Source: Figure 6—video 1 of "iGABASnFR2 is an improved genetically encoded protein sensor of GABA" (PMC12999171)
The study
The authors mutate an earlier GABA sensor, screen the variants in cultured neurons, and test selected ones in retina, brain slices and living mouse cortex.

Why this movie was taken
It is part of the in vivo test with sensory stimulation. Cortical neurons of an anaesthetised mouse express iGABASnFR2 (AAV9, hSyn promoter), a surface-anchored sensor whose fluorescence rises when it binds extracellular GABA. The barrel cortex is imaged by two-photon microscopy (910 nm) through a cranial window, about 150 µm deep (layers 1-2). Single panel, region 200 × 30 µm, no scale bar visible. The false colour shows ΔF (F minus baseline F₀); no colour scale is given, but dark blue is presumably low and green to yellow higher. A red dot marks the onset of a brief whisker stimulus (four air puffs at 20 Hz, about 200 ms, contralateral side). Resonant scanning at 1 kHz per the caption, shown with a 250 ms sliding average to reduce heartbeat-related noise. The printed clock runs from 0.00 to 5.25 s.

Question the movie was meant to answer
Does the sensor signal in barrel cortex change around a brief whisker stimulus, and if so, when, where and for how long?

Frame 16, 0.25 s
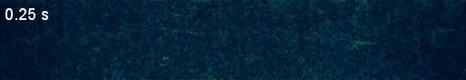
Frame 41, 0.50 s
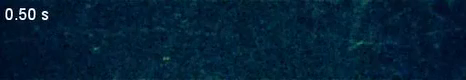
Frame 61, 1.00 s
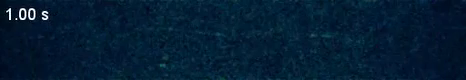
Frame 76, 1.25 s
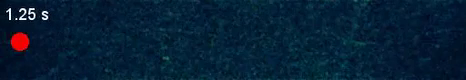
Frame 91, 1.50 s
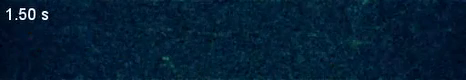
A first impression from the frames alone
The resting flicker before the stimulus is a faint preview of the pattern after it. Seen: the elongated patch and faint band at 0.25-0.75 s lie at or very near the later crossing point and its transverse band. The paired spot and the small distant spot of 0.50 s also return in place at 1.75 s, and a faint blob at the bump is already visible at 0.50 s. Inference: the resting and post-stimulus patterns share a spatial mode. Either the same tissue displacement occurs weakly at rest and strongly after the puffs, or the same local inhibitory sites are active spontaneously and then recruited by whisker input. Established knowledge: spontaneous and sensory-evoked cortical patterns can resemble each other, so the second reading is possible. The first is likelier here because resting structures swapped in opposite directions.

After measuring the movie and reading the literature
Resting flicker previews whisker response, probably through motion
In 5 of 7 images up to just after a whisker puff, one movie of a GABA sensor in mouse cortex already shows a faint version of the pattern that later appears strongly, and because this faint pattern has a different shape and some later-dark spots brighten when later-bright ones dim, small tissue movement (not measured directly) explains it better than spontaneous GABA release.

What cannot be tested comes first: the movie gives no F0, breathing, ECG or inert channel, it is one trial, and the paper has no second movie. The cause below is therefore inferred.

Seen: the 330 frames are 22 images held for 15 frames each. Of the 7 images up to 1.50 s, 5 resemble the 1.75 s map at zero shift (r 0.25-0.50, shifted nulls near 0.1), and 2 (0.00 and 1.00 s) do not. The match survives masking the named sites, and the quarters of the field rise and fall together (r 0.90-0.98). The first reader's observation stands, and extends to 1.25 and 1.50 s.

Is the resting map a small copy of the sustained response? No. In all 5 images it holds two to four times more of the early-specific component than of the plateau, while a scaled plateau with noise holds almost none. The later images also hold more of the early shape when the response is lower (Spearman -0.79, a check, partly built in), although 2.00, 2.50 and 2.75 s keep some at full plateau.

Do places that later darken behave oppositely at rest? Partly. Over the 7 images later-dark pixels brighten as later-bright ones dim (r = -0.82, p = 0.012, without filter rings). One eye-chosen pair about 3 µm apart does this strongly (r = -0.87). Blindly chosen neighbours are negative in 14 of 17, but the median is only -0.16, and the effect weakens away from bright structures (r = -0.68; -0.65, p = 0.054, with the pair masked).

A positive-going GABA sensor should not darken places beside those that brighten, nor need a changing shape; tissue moving through the focal plane would give both. I put axial or non-rigid motion at about 72%. A rigid lateral shift fails. Spontaneous GABA at the same sites (13%) and a gain or absorption change (12%) remain, and a real evoked GABA rise on top of motion is not excluded. What drives the motion is untested.

The paper presents the evoked signal as GABA and mentions heartbeat noise; I found no resting comparison, in vivo registration or inert control. The nearest known work, PMC7318612, already describes focus shifts that change small structures. Inert GFP can also mimic responses through blood (PMC12119086), while wide-field iGABASnFR2 had a quiet inert control (PMC12358812). This is a caution for reading one movie's fine pattern, not a new biological finding.

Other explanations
(1) Spontaneous GABA release at the same sites later recruited by whisker input, about 13%. For: zero-shift match, positive-going sensor, failed rigid-shift test, weak blind seesaw (median -0.16), real spontaneous cortical iGABASnFR2 signals at mesoscale (PMC12358812); sites with different onset times could give a changing shape. Against: later-dark pixels brighten at 0.00 and 1.00 s and fall after the puffs. (2) Gain or absorption change (heartbeat, blood, laser) weighted by F0, about 12%. For: quarters co-vary at 0.90-0.98, and a diffuse dimming could lower dark pixels. Against: a fixed F0-weighted pattern should not change shape, nor brighten one of two adjacent spots while dimming the other. Needs F0 to exclude. (3) Codec or display artefact, about 3%. Against: 0.75, 1.00 and 1.25 s change pattern and return; within-block variation is mostly below 0.1 grey level, one block 0.89.

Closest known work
Nearest: PMC7318612 (opened): z shifts of a few microns make small structures such as boutons brighten or dim in two-photon imaging and confound activity. Same: the kind of artefact. Differs: awake mice, calcium reporter, a correction method. What is left as new is only that one anaesthetised GABA-sensor movie shows such a pattern in 5 of 7 early images resembling its evoked map. PMC12119086 (opened): inert GFP shows sensor-like responses in mouse cortex, attributed to haemodynamic occlusion; it excluded z-motion and found no grating-driven brain movement, which speaks against assuming stimulus-driven motion. PMC12358812 (opened): spontaneous and evoked iGABASnFR2 at wide field, quiet cpSFGFP control; supports real GABA signals but at another scale. PMC10615848 (opened): iGABASnFR2 GABA waves in hippocampal slices; no in vivo motif. PMC9518861 (search abstract only): two-channel motion correction.

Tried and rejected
Rejected: chance overlap; resemblance confined to the named sites; resting map as scaled-down plateau; pure rigid lateral shift. Weakened on recheck: the dark-pixel enrichment at 0.00 s (26% of top pixels) depended partly on the paired spot and on filter rings, and falls to 15%, below its 99% null (19%), with the pair masked; the seesaw is clear in some neighbours, not in most. Not possible: comparison with F0. The early template comes from the 1.75 s image, which scores 1.0 by construction.

